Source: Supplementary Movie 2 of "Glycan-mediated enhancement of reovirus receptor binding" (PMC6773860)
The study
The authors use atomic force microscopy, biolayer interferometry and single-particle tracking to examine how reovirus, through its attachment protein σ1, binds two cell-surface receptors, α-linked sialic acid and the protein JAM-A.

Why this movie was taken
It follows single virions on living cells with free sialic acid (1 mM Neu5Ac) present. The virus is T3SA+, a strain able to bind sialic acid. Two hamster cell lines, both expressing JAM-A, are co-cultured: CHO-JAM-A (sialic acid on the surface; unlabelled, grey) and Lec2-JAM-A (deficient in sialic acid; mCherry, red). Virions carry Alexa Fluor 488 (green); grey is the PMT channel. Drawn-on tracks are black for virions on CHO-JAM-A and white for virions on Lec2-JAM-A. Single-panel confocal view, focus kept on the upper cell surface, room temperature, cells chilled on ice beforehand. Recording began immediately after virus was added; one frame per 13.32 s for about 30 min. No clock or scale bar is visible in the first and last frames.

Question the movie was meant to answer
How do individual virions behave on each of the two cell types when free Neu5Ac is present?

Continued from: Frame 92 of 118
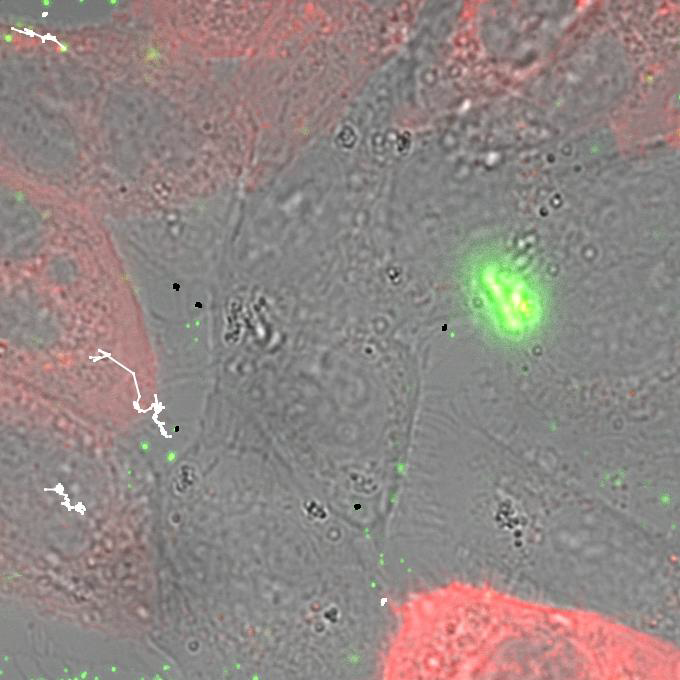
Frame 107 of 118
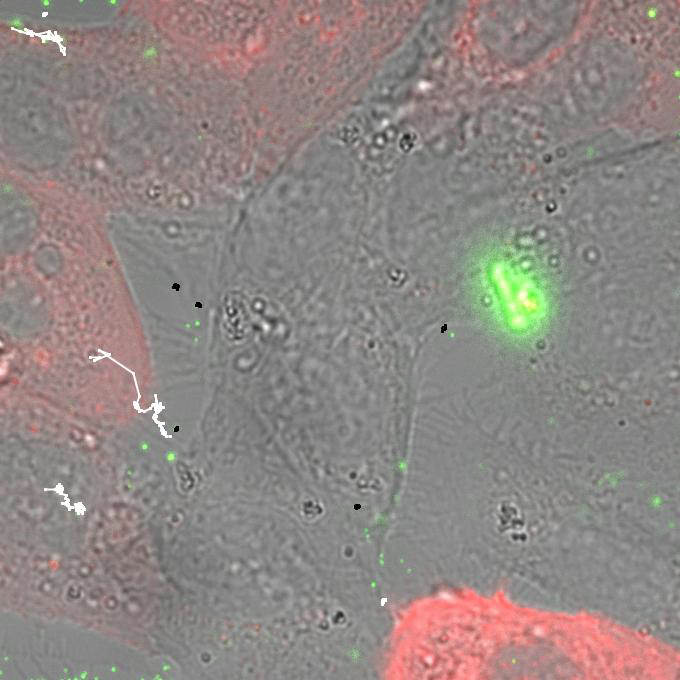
The contrast between mobile virions over Lec2 cells and fixed tracked virions elsewhere persists over about 200 s. On the upper-right Lec2 cell, an untracked virion jitters but drifts mainly one way, roughly along the lamella's front and toward the edge of the field, while that lamella withdraws partly and its mCherry signal dims. Transport with receptor-bearing membrane or movement inside an early endosome could both look like this, and the direction does not single out rearward actin flow. Another particle appears late on this cell and keeps shifting toward the edge of the field over several views, so it is not a stationary capture.

The upper-left Lec2 virion doubles back along the border, which fits local diffusion better than one-way transport; the lower-left one only jitters. The Lec2-tip track remains ended, leaving detachment, loss of focus and uptake unresolved.

Tracked CHO virions scarcely move, and the marked virion beside the lower Lec2 cell holds as that edge recedes slightly and spikes. Both larger particles at the CHO–Lec2 junction also remain attached.

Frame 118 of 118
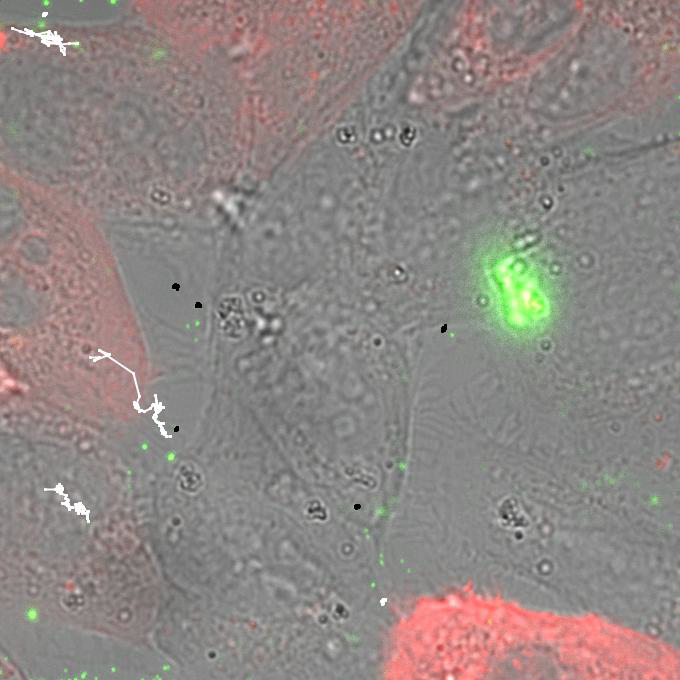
Tracked CHO virions remain fixed and virions over Lec2 cells remain mobile to the end, about 147 s later. The upper-left Lec2 virion takes a longer step along its border and the lower-left one drifts, as expected if receptor-bound virus diffuses in the membrane. Tracked CHO virions do not move, nor do the two white-marked virions left outside Lec2 margins.

The two sets of tracks therefore do not look alike with free Neu5Ac present, but cell type is not the only difference. Every track that spread lies over mCherry, whereas both still white tracks ended off it and three black ones lie on smooth surface that may be thin lamella or bare substrate. Substrate attachment, more JAM-A bonds per virion, residual sialic acid contacts or less mobile CHO membrane could each explain fixation; an untreated comparison is needed.

A large particle appears near the lower-left Lec2 edge and holds, probably a bound aggregate. The bright particles on the upper-right Lec2 cell are gone after moving up to the edge of the field, so they probably left view, which says nothing about detachment.

At a CHO–Lec2 corner, a refractile fold builds up with little mCherry, probably a CHO membrane ruffle.

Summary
Reovirus attaches through σ1, which can bind sialic acid and JAM-A. CHO-JAM-A cells offer both receptors, and Lec2-JAM-A cells essentially JAM-A alone. Free Neu5Ac should occupy the σ1 glycan site, leaving JAM-A as the likely anchor, but sialic acid binding is also reported to extend σ1 and raise its avidity for JAM-A (PMC8041799).

Within the first minute, some virions were already held near both cell types, while others streaked past and vanished. By about 5 min, capture had continued one particle at a time, and the virion at the Lec2 tip crept inward as that margin drew back. By 13.5 min, virions on two other Lec2 cells had also moved, while the tracked CHO virions stayed fixed and the upper-left Lec2 margin had withdrawn past a white-marked virion without moving it. At about 17 min the Lec2-tip track took two long inward steps that edge retraction could not explain, and it ended about a minute later. The lower Lec2 edge left another white-marked virion behind. At 26 min the five black tracks remained compact, and three of the five white tracks had spread. Uptake was never demonstrated.

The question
With Neu5Ac present, virions marked on CHO-JAM-A cells stayed almost immobile once attached. Those assigned to Lec2-JAM-A cells varied: the three still over mCherry crept, shuttled or stepped, and the two that stayed put ended outside the mCherry-filled margins. Frames 23, 62 and 118 show this best, with the long steps at frames 77 and 78.

The movie answers partly. In the study's companion movie without Neu5Ac, at the same elapsed time, four of five CHO tracks spread at least three times as far as the longest CHO track here, while the Lec2 tracks spread about as far as the three mobile ones here. In another companion, with Neu5Ac but a virus unable to bind sialic acid, all three CHO tracks spread. Immobility on the CHO side therefore fits Neu5Ac acting through σ1, either by removing loose glycan-mediated movement or by strengthening JAM-A binding. These are single fields with few tracks, none identifies the receptor, and some fixed virions here may not be on a cell.

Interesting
1. Fixed virions ignore retreating cell edges. Both still white-marked virions were left behind by Lec2 margins. Three of the five black tracks lie on smooth surface without nucleus or granules; one of these sites had been covered by Lec2 cytoplasm minutes before. A similar smooth gap beside the lower-left Lec2 cell held about a dozen fixed virions for most of the movie. Substrate, retraction fibres or thin CHO lamella could hold them; if substrate, the contrast between cell types is overstated. Confidence: high that they were left behind, moderate for substrate. Test: membrane label with z-stacks, virus on cell-free glass, and JAM-A blockade.

2. The Lec2-tip virion switched from creeping to long steps before its track ended. It could have entered a motor-driven endosome, moved with cortical flow, or briefly unbound; its faint signal at those steps also allows an error linking two particles. Confidence: low. Test: faster 3D tracking with a pH-sensitive virus dye, endosome markers, and actin or microtubule inhibitors.

3. Margins of several Lec2 cells receded: the left one progressively, the upper-left one by 13.5 min, and the lower one by the end. Recovery from chilling, contact with CHO cells or weaker adhesion by glycan-deficient cells could contribute. Confidence: high for retraction, low for cause. Test: virus-free, unchilled and single-cell-type cultures.

